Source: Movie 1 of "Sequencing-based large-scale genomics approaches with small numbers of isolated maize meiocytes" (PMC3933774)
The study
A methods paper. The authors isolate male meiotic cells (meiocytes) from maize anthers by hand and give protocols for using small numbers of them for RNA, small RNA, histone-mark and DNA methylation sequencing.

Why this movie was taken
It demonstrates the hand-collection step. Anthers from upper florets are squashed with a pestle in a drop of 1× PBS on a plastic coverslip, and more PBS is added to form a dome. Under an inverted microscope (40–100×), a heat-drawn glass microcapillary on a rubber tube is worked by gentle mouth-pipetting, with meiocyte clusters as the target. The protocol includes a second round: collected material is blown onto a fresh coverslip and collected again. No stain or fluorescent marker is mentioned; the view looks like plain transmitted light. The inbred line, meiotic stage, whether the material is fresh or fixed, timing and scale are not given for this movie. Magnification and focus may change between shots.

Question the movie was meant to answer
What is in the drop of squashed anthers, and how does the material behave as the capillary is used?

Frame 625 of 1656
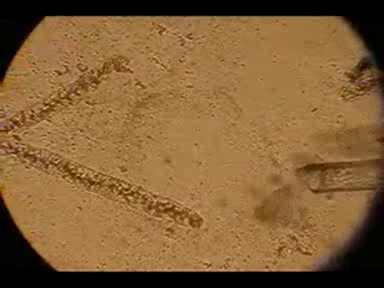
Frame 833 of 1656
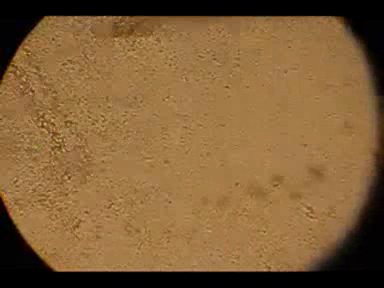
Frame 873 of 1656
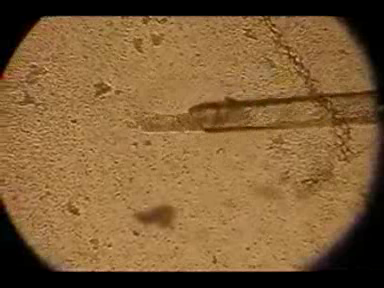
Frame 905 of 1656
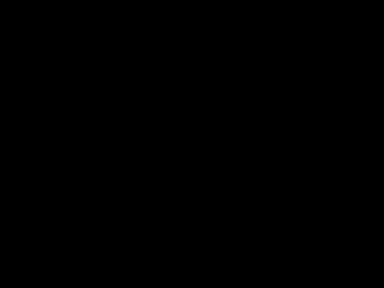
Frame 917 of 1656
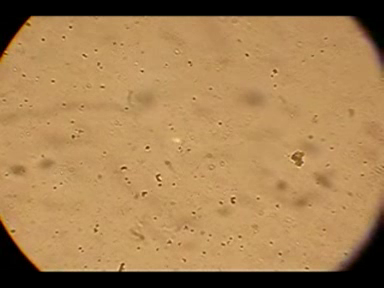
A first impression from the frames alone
One column looks smooth and sheathed, then jagged and marginless, then sheathed again. The frames show this body with a clear margin and rounded tip at 614-661. At 709-756 it is a serrated, refractile strand with little visible margin. At 803 it again shows a pale tube around granular contents as it enters the glass. The jagged state closely resembles the strip at 1549-1558 that I called probable wall or collapsed column. My inference is that the jagged look depends on focus height, twisting or reversible collapse of the sheath, and does not identify tissue. That would weaken the use of appearance to tell meiocytes from wall.

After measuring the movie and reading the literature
One cell column fades and regains its outline
One long column of cells from a squashed maize anther loses most of its clear outline when a glass tube drags and drops it and regains it when gripped again; being out of focus can explain this for its free half, but not by blur alone for the other half.

Squashed maize anthers release long cell columns. The first reader saw one look sheathed, then jagged and edgeless, then sheathed again, and inferred that appearance does not identify tissue. What follows rests on one body and one cycle.

The body is very probably the same throughout. It can be followed through gripping, dragging, release beside a dark lump and a second uptake. The weak link is one fast move at 700-703, when the lump moves with it.

The outline does fade and return. A line score along its edges averages 20.3 before the drag, 8.8 at 702-758 and 18.0 after re-gripping. The order survives shifted tracings in 7 of 7 frames. Recovery begins, unevenly, while nothing touches the body. The contents are granular throughout, so the 'smooth' state is overstated.

No focal series exists, and the one test of blur that could be run gave a split answer. In the free half, margin follows what blurring sharp frames predicts in 12 of 20 frames at 703-766, with 4 above and 4 below. In the held half it is lower than predicted in 20 of 20. Blur alone is therefore rejected as a full account. It remains good for the free half just after release: that half loses contrast while floor grains keep theirs, so it had left the focal plane. When re-gripped, the lower edge reappears within six frames as granules shift away from it, which suggests turning. A kink is visible in the held part. I therefore favour a mixture of height, tilt and turning or folding, at about 65%. A reversible slackening of the sheath stays open at about 20%. Height, rotation and sheath state are all unmeasured.

The comparison with the later strip fails as stated: the strip's margin is strong in 3 of 3 scored frames. It lies in one field with a pale column showing cell-like units. The pale one is taken, and the strip leaves the view uncollected by 1597. Two bodies can thus differ within one field. The narrow lesson is that, for this body, a missing outline in a single frame was not a lasting trait. Whether appearance can separate meiocytes from wall is untested here.

The paper does not discuss this in the passages read or in its five figures. MeioCapture in wheat is the nearest opened work; the passages read do not describe the effect. I class it as mainly a viewing and handling effect of low interest.

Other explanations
1. Reversible slackening or collapse of the sheath, about 20%. For: held-half margin below blur in 20 of 20 frames although its contrast is high at 727-757 (0.18-0.21). Against: partial recovery untouched; a faint edge remains at 757-766; no refilling is seen. Not excluded: my width measure was too unstable to test it.
2. Turning, twisting or folding with no focus change, about 10%. For: kink near x=265 at 739-766; sudden lower edge at 778-781. Against: free-half contrast loss at 703-712. It probably contributes to the best explanation.
3. A different body at 709-756, about 3%. Against: lump and flap move along with it, and no other body is seen to enter.
4. Compression or tracing error alone, about 2%. Against: persists over many frames; survives centreline jitter in 7 of 7 frames.
Separate question, tissue identity: cannot be told. No nuclei, stain or resolved cells in this body.

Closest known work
Nearest opened: PMC6249822 (MeioCapture, wheat; passages). Same: meiocyte columns from anther locules, collected by capillary with a second clean-up drop, a few somatic cells coming along. Differs: wheat, extruded columns, and the passages read do not describe an outline that changes with focus or handling.
PMC4032173 (maize, same collection method; passages), PMC3018465 (Arabidopsis, same method, tapetal/wall genes compared; passages) and PMC7835676 (barley clusters; passages): none of the passages read describes it.
PMC4844282 (plasmolysis; search opening only): a lead for rival 1, not a test.
What is left as new: only a worked single example that an outline can fade and return in one column. That outlines of transparent objects vary with focus and orientation is established microscopy knowledge.

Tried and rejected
Rejected: blur as the whole explanation (held half, 20 of 20 below prediction; free half 12 of 20 within). Rejected: equating the 709-756 state with the 1549-1594 strip, whose margin is strong. Failed test: width from the variance profile (18-31 px) could not test collapse. Contaminated control: the first upper floor patch and two of three later patches are crossed by objects; only the lower-left patch was used. Failed control: the upper column has crowded background bands (ratio 1.6-1.9 in 3 of 3 frames). Note: background strips reach 6-8 at 799, close to the lowest body scores (5-9), so in the weakest frames an edge can hardly be told from background.

